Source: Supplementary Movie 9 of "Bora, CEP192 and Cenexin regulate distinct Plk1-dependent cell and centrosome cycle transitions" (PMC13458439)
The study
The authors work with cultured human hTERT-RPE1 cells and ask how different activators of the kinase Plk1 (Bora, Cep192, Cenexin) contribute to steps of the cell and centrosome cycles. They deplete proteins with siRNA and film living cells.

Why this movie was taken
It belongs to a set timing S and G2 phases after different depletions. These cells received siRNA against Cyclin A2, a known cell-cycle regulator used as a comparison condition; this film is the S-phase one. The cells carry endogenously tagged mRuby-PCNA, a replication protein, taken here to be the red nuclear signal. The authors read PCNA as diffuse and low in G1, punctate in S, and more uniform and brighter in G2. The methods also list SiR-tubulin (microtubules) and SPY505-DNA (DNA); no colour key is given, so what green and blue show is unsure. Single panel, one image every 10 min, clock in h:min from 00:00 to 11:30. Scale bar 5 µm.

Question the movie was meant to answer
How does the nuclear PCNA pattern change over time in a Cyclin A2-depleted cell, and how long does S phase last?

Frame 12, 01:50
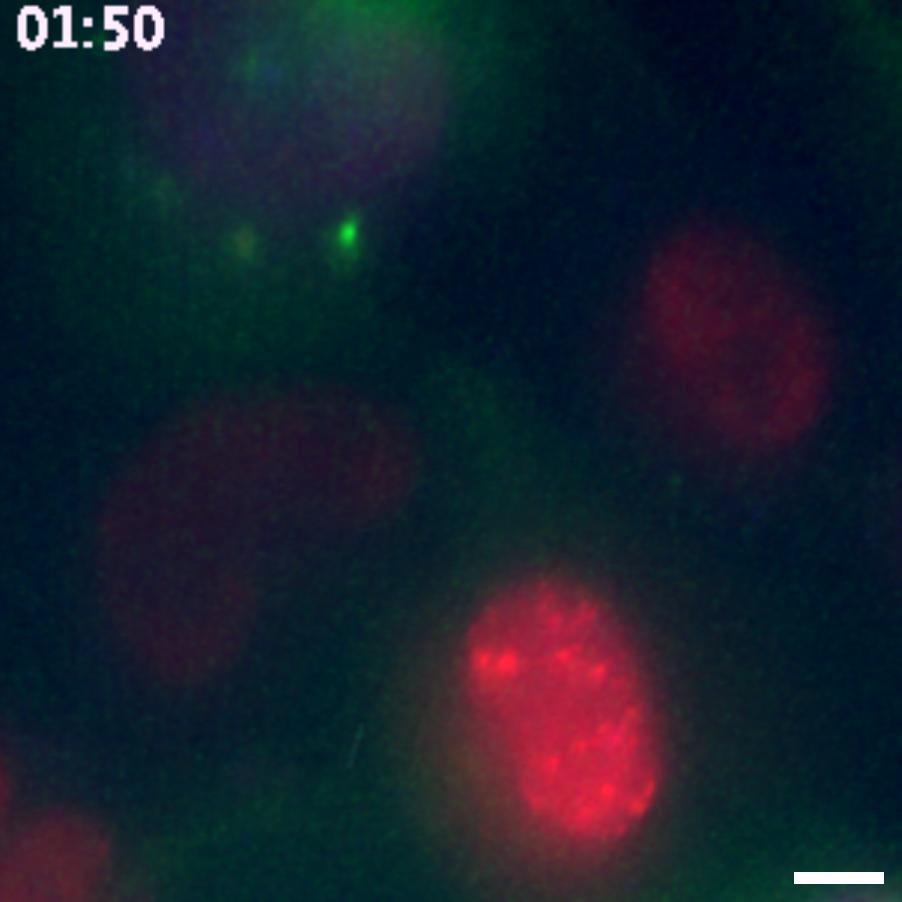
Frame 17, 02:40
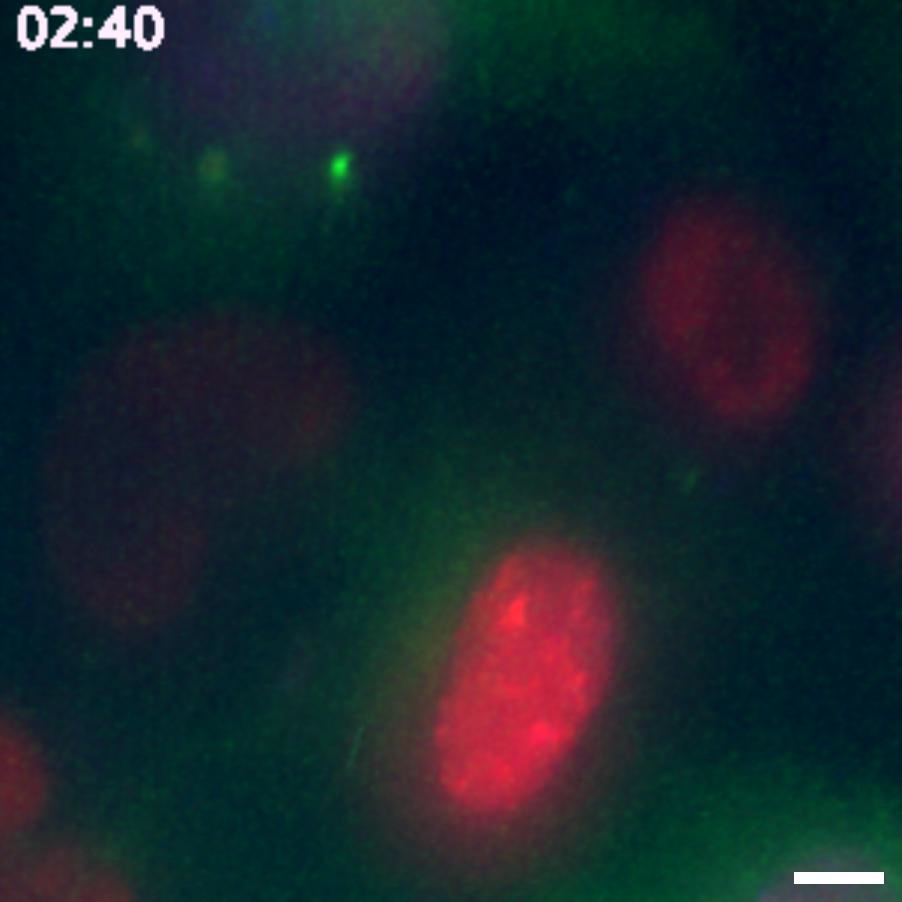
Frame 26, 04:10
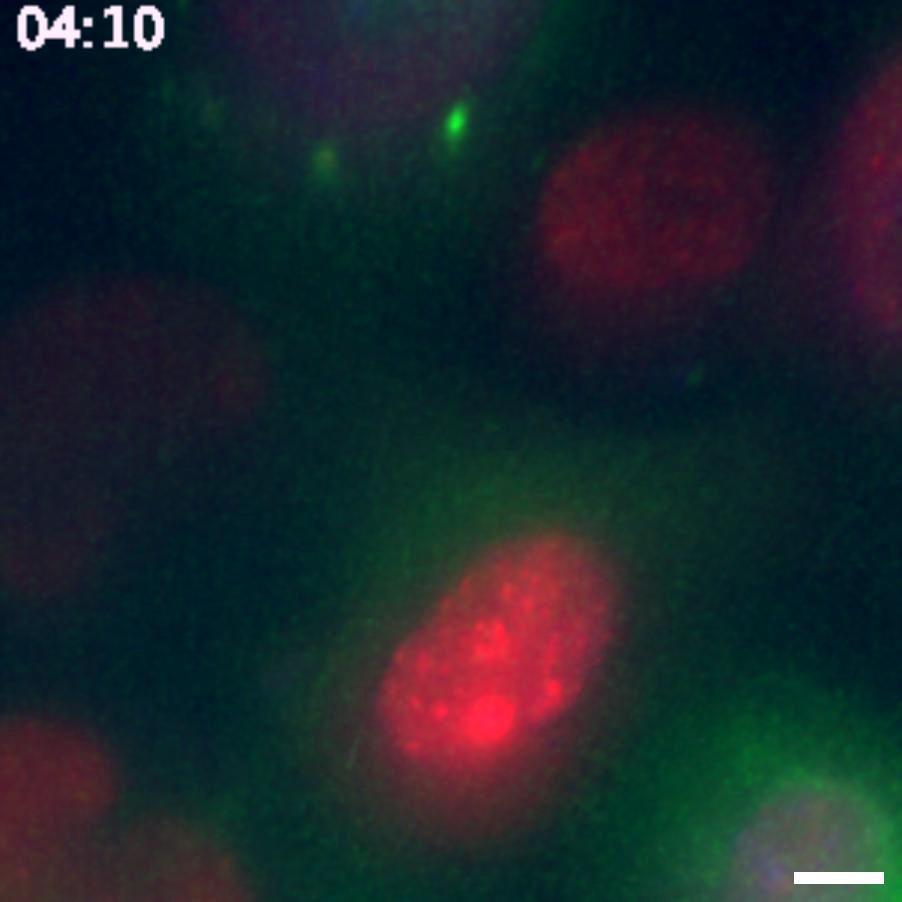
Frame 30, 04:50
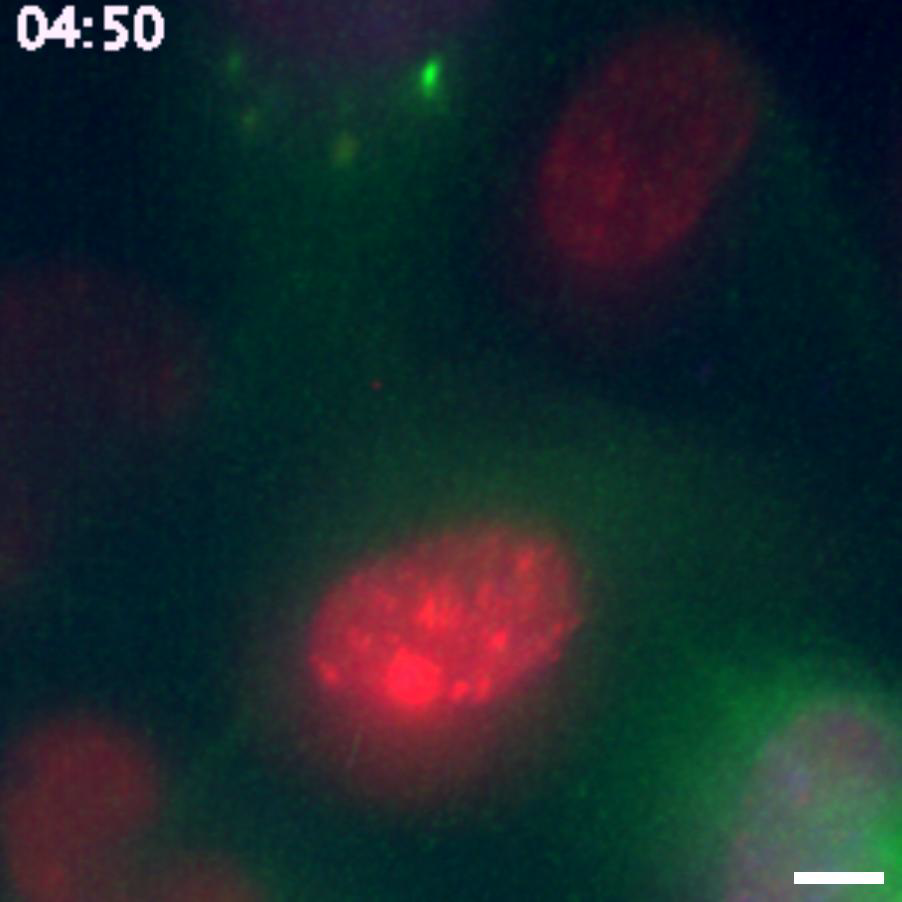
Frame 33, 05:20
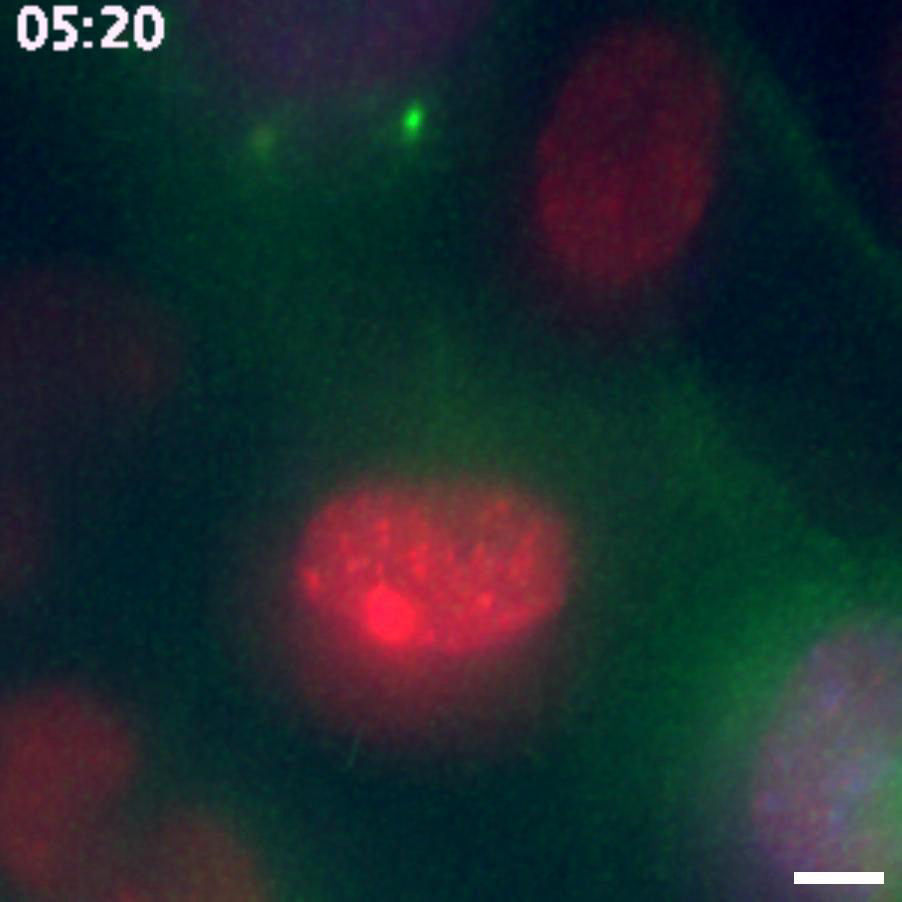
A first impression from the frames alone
One dense chromatin block holds extra PCNA for about 8 h, with a slow build, a 2 h plateau, a fast collapse and a long tail. Seen: PCNA rises over the dense DNA patch from about 00:50, forms a rounded body by 03:20-03:30, stays about 3 µm until 05:20, collapses to a streak about 1 µm wide within 50 min, then persists as that streak until about 08:20 and fades by 09:10. The DNA patch itself stays. Known: the inactive X of mouse myoblasts replicates as a patch in roughly 80 min (cited in the notes). Inference: the collapse followed by a tail suggests two parts in one block, a bulk copied by many forks and a remainder that is origin-poor, late-firing or slow to unload clamps. Reduced Cyclin A2-CDK activity could stretch the tail, but one cell without a matched control cannot show this. The tail could also be a second chromosome region lying next to the block.

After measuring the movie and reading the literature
Dense chromosome block copies in two steps
In the one slowly replicating human cell filmed here, a compact DNA block first fills with the replication clamp PCNA for about two hours, then keeps only a thin streak of it for over two more hours; this fits the already reported two-step late copying of the inactive X chromosome, but the block's identity was not tested.

This rests on one cell, and the tests that would name the block or show ongoing synthesis could not be run. The question is how one compact DNA block in a Cyclin A2-depleted RPE1 nucleus is copied.

I removed drift and rotation and followed the block by its DNA stain alone, so its position did not depend on PCNA. It can be tracked through all 70 frames. PCNA there is not raised at first and only weakly from 01:00. A distinct focus is secure from about 02:30 and fills a body about 3 µm wide from 04:20 to 05:20. That plateau is clipped on the display. Between 05:20 and 06:10 the body shrinks from 8.7 to 2.0 µm2. A streak about 1 µm wide then persists until about 08:30, with dips, and is gone by about 09:10. It lies within 0.1 µm in-plane of the DNA centre and shares its axis. Fixed thresholds give the same course, and a second dense DNA patch gains no PCNA at those times. The reader's shape is right; "8 h" is nearer 6-6.5 h.

Large blocks occur in 4 of 4 other S-phase films. In siCenexin a body of about 1 h 40 min shrinks to a streak lasting 2-3 frames; in siControl a peripheral double focus goes within about 20 min. siPlk1 leaves a bar for about 30-40 min by eye. So shrinkage to a remnant is ordinary; a tail over 2 h is seen in this cell and in 0 of 2 others that could be timed.

The two steps have a known counterpart. RPE1 cells carry an inactive X whose two heterochromatin types occupy separate territories and replicate one after the other in late S. That identity is inferred here, and an autosomal satellite block is a real alternative. Slow synthesis cannot be separated from retained clamps. Against the reading, the streak ends about two hours before the last foci, and a mouse sequencing study describes the inactive X as replicating uniformly (abstract only).

The source paper prints this cell in Fig. 3B, body and streak included, but reports only total S length; Fig. 5 is the same in kind.

What could be new is that Cyclin A2 loss stretches the second step more than the first. With one cell per condition and unmatched blocks, this is a lead only. Unclipped z-stacks in control and depleted cells, followed by XIST and H3K9me3 staining and a nucleotide pulse in the tail, would decide it.

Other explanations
1) A neighbouring or overlying domain makes the tail. For: flat films, published slices 1 µm apart, so a z offset is untested. Against: in-plane offset about 0.08 µm and the same axis for over 2 h. About 0.15.

2) Clamps retained or slowly unloaded after synthesis, or the plain end of one continuous process with gradually fewer forks. For: PCNA marks clamps, not synthesis; shrinkage to a remnant also occurs in siCenexin and siPlk1. Against: area stays near its level for about 2 h after a 50 min collapse. About 0.2.

3) Body turned edge-on, or focus loss. Against: integrated PCNA falls at least about twofold from a clipped value, DNA patch and red sharpness persist. Frame 38 is a small focus dip. About 0.03.

4) Autosomal satellite heterochromatin instead of the inactive X (overlaps with the two-part reading). For: siBora and siPlk1 show several large bodies; the dense DNA patch is only 1.3-2.6 µm2 at half height, smaller than the clipped PCNA body. About 0.3.

5) Display clipping. It shapes the flat top and inflates body width, but the streak is present at three fixed thresholds in most tail frames.

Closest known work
Nearest: PMC3498190 (opened). In hTERT-RPE1 (46,XX), PCNA and CAF1 mark the replicating inactive X in late S; it states, citing earlier work, that the two Xi heterochromatin types replicate in distinct consecutive periods. Same: cell type, replicating block, two-step order. Differs: fixed cells, Xi shown, no durations, no Cyclin A2 loss. The primary paper it cites was not found in my searches. Left as new: only a live time course of one unidentified block in one depleted cell.

PMC11514477 (opened): live mRFP-PCNA in mouse C2C12; most of the Xi duplicated in about 1.5 h, earlier in S. Same: live PCNA block with a timed lifetime. Differs: mouse, one synchronous step in the parts read.

PMC10442229 (abstract opening only): the entire Xi replicates rapidly and uniformly in late S; speaks against a two-part reading.

PMC3447815 (opened by keyword): live endogenous PCNA patterns; no inactive-X passage found.

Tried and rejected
A first tracker locked on the wrong spot, was checked and replaced; its numbers are unused. The start at 00:50 was rejected as insecure. Edge-on rotation was rejected on integrated signal. Blue is too noisy in siControl, siCenexin and siBora to follow a DNA patch, so their blocks are known by PCNA only. In siBora and siPlk1 automatic size merges neighbouring bodies and the siPlk1 track jumps after frame 71; the bar there is by eye. The siControl track wanders before frame 19. The second DNA patch was weak in blue before about frame 39, so its early PCNA gain (1.1-1.4, frames 2-25) is not interpreted.

